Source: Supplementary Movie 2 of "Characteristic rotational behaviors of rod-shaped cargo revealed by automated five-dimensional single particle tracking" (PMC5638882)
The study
The authors follow the position and orientation of single transferrin-coated gold nanorods at living A549 human lung cancer cells, to learn how such cargo moves during clathrin-mediated endocytosis and transport inside the cell.

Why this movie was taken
It belongs to a set following one nanorod on one cell and covers an early stage of its binding to the membrane. It is a single grey panel, apparently ordinary differential interference contrast (DIC); no fluorescence is shown, although the cells in these experiments were transfected with EYFP-clathrin. A nanorod appears as a diffraction-limited spot with bright and dark parts on grey. The two intensities depend on its orientation, so a change in spot contrast can report rotation; in this kind of DIC, a change in height can also alter the signal. Most rods in the study were 40 × 80 nm. The paper says the tracked rod lies beside a cell feature of constant contrast; these frames carry no label marking it. No clock or scale bar is visible; frame interval and scale are not stated for this file.

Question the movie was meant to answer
How do the position and the bright/dark appearance of a membrane-bound nanorod behave over time at this stage?

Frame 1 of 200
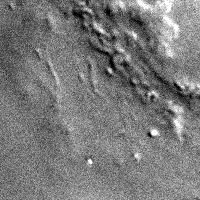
An A549 lung cancer cell is being offered gold nanorods coated with transferrin, its iron-carrying ligand. Transferrin receptors in the plasma membrane bind the coat, and because each rod carries many transferrins, several receptors can probably hold it at once. In clathrin-mediated endocytosis generally, AP2 and clathrin gather such receptors into a coated pit, which bends inward until dynamin cuts it free. A rod held by few receptors should drift and turn with thermal motion, and more tethers or a forming pit should restrain it. This movie probes that early, membrane-bound stage through the rod's position and its bright/dark balance.

In this frame the cell shows a rough, granular band of strong refractive relief, probably thicker cytoplasm packed with vesicles or a ruffled margin, beside a smoother and probably thinner expanse. Faint curved ridges there could be membrane folds or actin bundles. Several compact spots lie on or near the cell: some are mainly bright, one has a dark flank, and a small dark spot capped by a bright arc sits at the edge of the granular band. Any could be a rod, but vesicles and granules also give such contrast, and one frame cannot tell whether a candidate is free to move or turn.

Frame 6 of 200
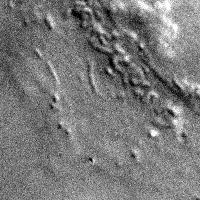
One small particle on the smooth part of the cell now behaves as a membrane-bound nanorod should: it stays essentially in place while its contrast switches. It is almost wholly bright for two frames and becomes a dark-bright pair in frames 3 and 4. In frame 5 the pair's axis has swung, with the dark part now above a strong bright part, and by frame 6 the dark part dominates. These quick changes in both balance and axis fit a rod that its transferrin-receptor links hold in place but still let turn, probably through few or flexible tethers. A second candidate nearby loses its bright signal after one frame and slowly regains a dark-bright form, so rotation is less certain there. The larger bright spot beside the granular band stays mainly bright, making it a plausible constant-contrast feature.

Meanwhile the curved ridges sharpen and small dark-bright puncta emerge along one of them. Because this is gradual and spread across the cell, a focus or height change probably contributes, and it could also explain the second candidate, but it poorly explains the first particle's reversals. Nothing here shows pit formation or uptake.

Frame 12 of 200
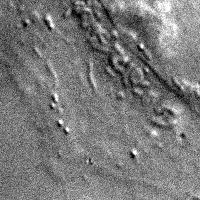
The rod on the smooth part of the cell is still held by its receptors yet still turning. It flares almost wholly bright in frame 7, shrinks to a weaker bright spot, then alternates between paired forms. By frame 12 its dark centre has bright on both sides, whereas frame 6 had dark beside bright on one side only. Its centre shifts by less than its own width, so the transferrin-receptor links probably act as a flexible anchor, limiting travel more than rotation. Brief tilting could add to the flare.

The second candidate behaves differently: its dark-bright form strengthens without reversing, as do the puncta along the ridge. Such shared, gradual change suggests a slow focus or height shift acting on vesicles or granules, so this particle now looks less like a turning rod and could itself be the stable-contrast neighbour. The larger bright spot I favoured for that role dims somewhat by frame 12. Granules in the thick band also change form, through transport or focus. Nothing yet shows a pit restraining the rod.

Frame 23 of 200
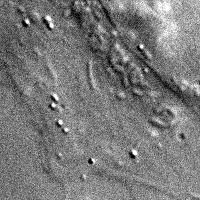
The receptor-held rod still turns in place, but it now seems to dwell longer in one range of orientations. After frame 12 its centred dark form gives way to a nearly all-bright spot, strongest around frame 16, and the rod is mainly bright whenever seen through frame 21. By frame 23 it is mainly dark with bright on one side, while its centre has barely moved. A swing from bright- to dark-dominated fits a large reorientation of its long axis. The tethers may favour some angles without locking any, though unseen turns within the bright run are possible.

The neighbouring dark-bright particle keeps its form throughout, so a focus shift explains the rod's reversal poorly; height change in the rod itself could still contribute. That steadiness makes this particle a better constant-contrast feature than the bright spot I favoured at frame 6. Ridges fade slightly and granules rearrange nearby, but nothing shows a pit restraining the rod.

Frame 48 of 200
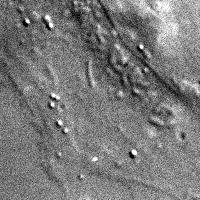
The receptor-held rod goes on turning, now mostly within its bright-dominated range of orientations, and it begins to travel on the membrane. It is nearly all bright by frames 24–26, shows dark beside bright at 27–28, is bright again at 29–31, mostly dark at 32 and paired at 34. From frame 39 it is bright-dominated in every frame to 48, though weaker or more elongated at 43, 44 and 48. The return of the bright form after each swing suggests that the tethers favour some angles, probably because a few receptor links bias how the rod lies on the membrane, but the flips through frame 34 show that they have not locked it.

By frame 48 the rod's centre lies about one spot width closer to the steady dark-bright neighbour than at 23. The neighbour itself barely changes in form or place, so neither focus nor stage drift explains the flips or the shift. Diffusion of the bound receptors, or exchange of links, would produce such creep. Along the ridge, one bright spot resolves into a side-by-side pair, perhaps vesicles or granules shifting. Neither extra tethers nor an early pit is visible.

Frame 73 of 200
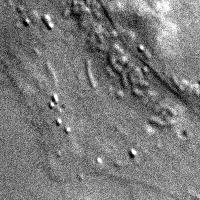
The receptor-held rod creeps further along the membrane while still turning through a wide range of orientations. It fades to an elongated smear at frame 52, becomes a dark-bright pair at 54–55 and 59, nearly vanishes at 60, and then holds a compact, strongly bright form from 61 to 69. Dark returns at 70 and dominates at 71 before the rod is bright again at 72. The bright-dominated range is therefore only favoured, and full reversals still interrupt it.

Its centre has moved toward the steady dark-bright neighbour by roughly one more spot width since frame 48, mostly between frames 54 and 61. It stays advanced through the long bright run, when spot shape hardly changes, so the shift is a real displacement. That neighbour stays put, arguing against stage drift. Receptors diffusing together or exchanging links would explain such creep. Nanorods bound to the plasma membrane of cultured Huh7 cells likewise random-walk while turning rapidly, with short-range caging attributed to fences anchored to the cortex [PMC8975244].

Along the ridge, the side-by-side pair becomes one elongated dark-bright form by frame 65, probably vesicles or granules shifting or overlapping.

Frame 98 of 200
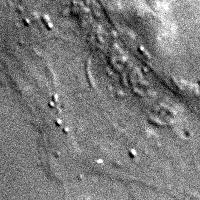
The rod stays receptor-bound and mostly in its bright-dominated range of orientations, but it still swings out of it. At frames 77–79 a dark flank appears on the side facing the steady neighbour, and by 80 dark almost matches bright; 83 is another such form. Strong bright forms come between and after, with brief dimming at 85–86 and 95 and broad forms at 97–98. The neighbour's unchanged dark-bright pair argues against focus as the cause, so the tethers bias the rod's rotation without stopping it.

The rod's centre shifts away from that neighbour by somewhat less than its own width at frames 77–81 and is back by 84, part of which may be the changing spot shape. By the end of the interval it lies slightly nearer the neighbour than at frame 73. Short-range jiggling is therefore superimposed on a slow creep, as expected if the receptor links are flexible and can also diffuse or exchange. Nearby, the bright feature beside the granular band becomes more diffuse, perhaps from organelle movement or local height change. Nothing here indicates pit closure or uptake.

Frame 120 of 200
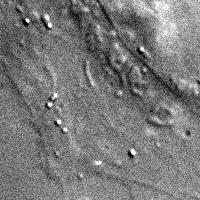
The receptor-held rod flickers repeatedly out of its bright-dominated range of orientations and back, so its tethers bias its angle without locking it. It is compact and strongly bright from 99 to 103, then weak at 105–106, bright at 107, faint with a dark part beside the bright at 109, bright at 110, faint again at 111–112 and bright by 113. It dims once more at 117 and broadens at 120. The steady neighbour stays strong through all these dips, which argues against a focus change. A rod turning or tilting quickly on flexible links is the best explanation, although short height excursions could also dim it.

The rod comes nearest to the neighbour around frames 99–106, then backs off by about half its own width. Each dip is followed by recovery close by, so there was no clear detachment, and the quick reversals argue against progressive capture by a pit.

Along the ridge, two adjoining bodies move apart, and the upper one changes from elongated to a smaller bright spot with a dark flank. These are probably vesicles or granules being transported or jostled, since the next body along holds still.

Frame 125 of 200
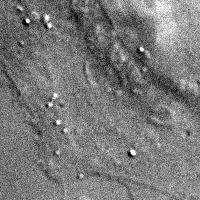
The receptor-held rod abruptly loses its visible signal, so its state can no longer be read from contrast alone. It tightens from a broad form into a compact bright spot by frame 122, weakens at 123 and partly recovers at 124. At 125 no spot stands out from the background at its site. Until then it stays in its bright-dominated range and shifts toward the steady neighbour and back by less than its own width, as expected for a flexible receptor tether.

A turn or tilt to a low-contrast orientation is a plausible cause, given the reversible dip near frame 109, but a height excursion or detachment would look the same here. The neighbour stays strong, yet the curved ridges and granular band blur while two small particles sharpen slightly. Focus has probably shifted and may contribute, although that blurring is more gradual than the rod's loss. Only its return at this site would show that the tethers held, and one missing frame is no evidence of uptake.

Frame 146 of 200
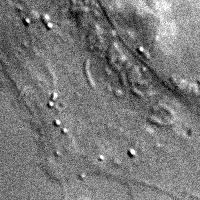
The rod's signal is back at frame 126, so the tethers probably held and the blank at 125 was a turn, tilt or brief height excursion rather than loss from the membrane. The rod then turns through its full range of contrasts: it is blank again at 127, bright at 128, a dark-bright pair at 129, wholly dark at 130 and 134, bright at 132–133 and 135, dark-dominated at 137, and bright at 138–140. A different rod landing there cannot be strictly excluded, but it is less likely. Dark-dominated forms are about as frequent here as in the first frames, so receptor links have not progressively locked the rod, which argues against firm pit capture by this point.

Across the blank at 127 the rod also steps sideways, roughly at right angles to its line toward the steady neighbour, by somewhat less than its own width, and it stays displaced through 146. The neighbour does not share this step, so the anchor itself probably moved.

From 143 to 146 a strong dark part sits beside the bright one and changes side from frame to frame. The field is out of focus early in this interval, and the ridges and granular band sharpen from about 139 onward. The flanks on the ridge puncta keep one fixed side, however, so the rod's changes are best read as rotation.

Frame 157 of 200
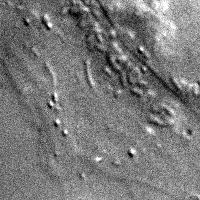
The receptor-held rod is still turning on its tether, and its contrast swings quickly rather than settling. It is wholly dark at frame 147, a dark-bright pair at 148, faint at 149–151 with a dark part still visible, compact and bright at 152, broad at 153, dim again at 154–155, and broad and bright at 156–157. Passing from all dark to all bright in five frames fits thermal turning or tilting on a few flexible receptor links, with brief height excursions possible in the dim frames. The centre lies farther from the steady neighbour in the broad forms but moves back between them, staying within about its own width, so in this interval the rod jiggles rather than travels along the membrane.

The ridges and granular band continue to sharpen, probably with focus, yet the neighbour and the ridge puncta keep their dark-bright form while the rod's dark part comes and goes, so orientation is the likelier cause. One ridge body shifts slightly away from its partner, probably a jostled vesicle. Nothing indicates firm capture by a pit.

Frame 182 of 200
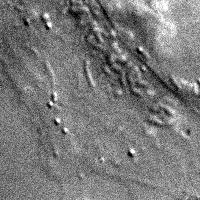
The receptor-held rod spends most of this interval in its bright-dominated range of orientations but leaves it repeatedly for a frame or two. It is compact, round and very bright at frames 158–161 and 165, becomes a dark-bright pair at 167, is bright again at 169–170, weakens at 171–172, and shows dark flanks at 175 and 177 between bright frames. By 182 it is only a weak spot with a slight dark part. The few receptor links still seem to bias its angle without locking it.

The remnant at 182 lies nearer the steady neighbour by about half to one rod-spot width, but loss of the broad form's far side could produce much of that shift; otherwise the rod holds about the same distance from the neighbour. The neighbour and ridge puncta keep their contrast, so focus is an unlikely cause, though a brief height excursion of the rod remains possible. Beside the granular band, the bright feature fades and spreads gradually, probably an organelle shifting in height. The rod shows no progressive restraint, as a closing pit might impose.

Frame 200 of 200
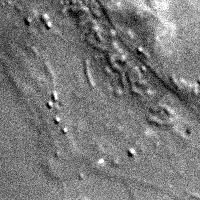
The receptor-held rod returns to its bright-dominated range of orientations, so the weak state at frame 182 was another reversible excursion and the tethers probably held. It is bright by frame 183 and compact at 185, shows a dark part beside the bright at 189, dims around 192, is broad at 194, compact at 195–196, weak and split at 198–199, and compact and bright again at 200. Its centre moves away from the steady neighbour until about 195 and then partly back, by less than its own width. It also drifts sideways, undoing most of the step it took near frame 126, while the neighbour's dark-bright pair stays put. Thermal turning or tilting on a few flexible receptor links explains the contrast best, although height changes could add to the dimming.

Over the whole movie the rod both turns and travels. It ends about three spot widths nearer the neighbour than it began, having covered nearly all of that by about frame 105. Its contrast never settles: bright-dominated forms prevail, but dark-dominated ones were frequent at the start and again around frames 129–147, so nothing shows a steady narrowing of its rotation. Stable capture by a pit is not evident, and without the clathrin signal an early pit cannot be excluded. Meanwhile granules in the thick band rearrange, perhaps through organelle transport.

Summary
Transferrin on a gold nanorod binds transferrin receptors, tethering the rod to an A549 cell by links loose enough that it turns and also travels. Throughout the movie the rod switches between bright, paired and dark forms, often from one frame to the next. Bright-dominated forms prevail, in about nine frames of ten. Dark-dominated forms cluster at the start (frames 4–32) and again at 129–147, with another at 71; the signal vanishes at 125 and is back at 126.

The rod also moves about three of its spot widths toward a steady neighbour by about frame 105. It stays roughly that far along, with a sideways step near frame 127 that is mostly undone by 200. The neighbour shares neither the flips nor the travel, so focus and stage drift do not explain them. Receptor diffusion or exchange of links probably carries the rod. No uptake is visible. Early sharpening and a focus shift around frames 121–145 affect much of the field, but the neighbour changes little after frame 23.

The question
At this early stage the membrane-bound rod rotates fast and translates. After slow trends are removed, its bright-minus-dark signal is almost uncorrelated from one frame to the next, so it turns on a timescale no longer than the frame interval and each image samples or averages that motion. In the paper's focus scan of fixed rods, moving 0.4 μm above or below focus never turns a bright rod dark, whereas changing its orientation does. The full reversals here are therefore best read as rotation; simple dimming could still include height. That calibration used a related form of DIC, so it transfers with some caution.

In the companion late-stage movie, the rod still flips between bright and dark but keeps a nearly constant distance from the bright-dark feature beside it. Contrast flips alone therefore do not create a displacement of several spot widths, and the loss of travel, rather than of rotation, distinguishes that later stage. Rods bound to the plasma membrane of Huh7 cells also random-walk while turning rapidly, with short-range caging [PMC8975244]. Without a time scale or clathrin signal here, absolute speed and pit formation remain unresolved.

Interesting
1. The rod's net approach comes mainly between frames 24 and 105, in gradual creep and small steps, with brief retreats. It could be diffusing between small cortical corrals, or exchanging receptor links one at a time. Confidence: moderate for the travel, low for the cause. Test: vary transferrin density on the rods, add competing free transferrin, perturb cortical actin, and image clathrin alongside.

2. Several bodies form a row beside a curved ridge and largely keep their order from frame 23 to 200, though spacing shifts slightly. They could be lipid droplets or vesicles held along a cytoskeletal track, or immobilised rods. Confidence: moderate for persistence, low for identity. Test: label lipid, endosomes, actin and microtubules, and check for plasmonic scattering.

3. A small dark body near the granular band has its bright side opposite that of most puncta. It moves away from the ring-shaped structure beside it by about two rod-spot widths between frames 48 and 146, then stays there. It could be a low-index, fluid-filled vesicle such as a macropinosome, or simply lie at another focus. Confidence: moderate for the movement, low for identity. Test: fluid-phase dextran uptake with a focus series.

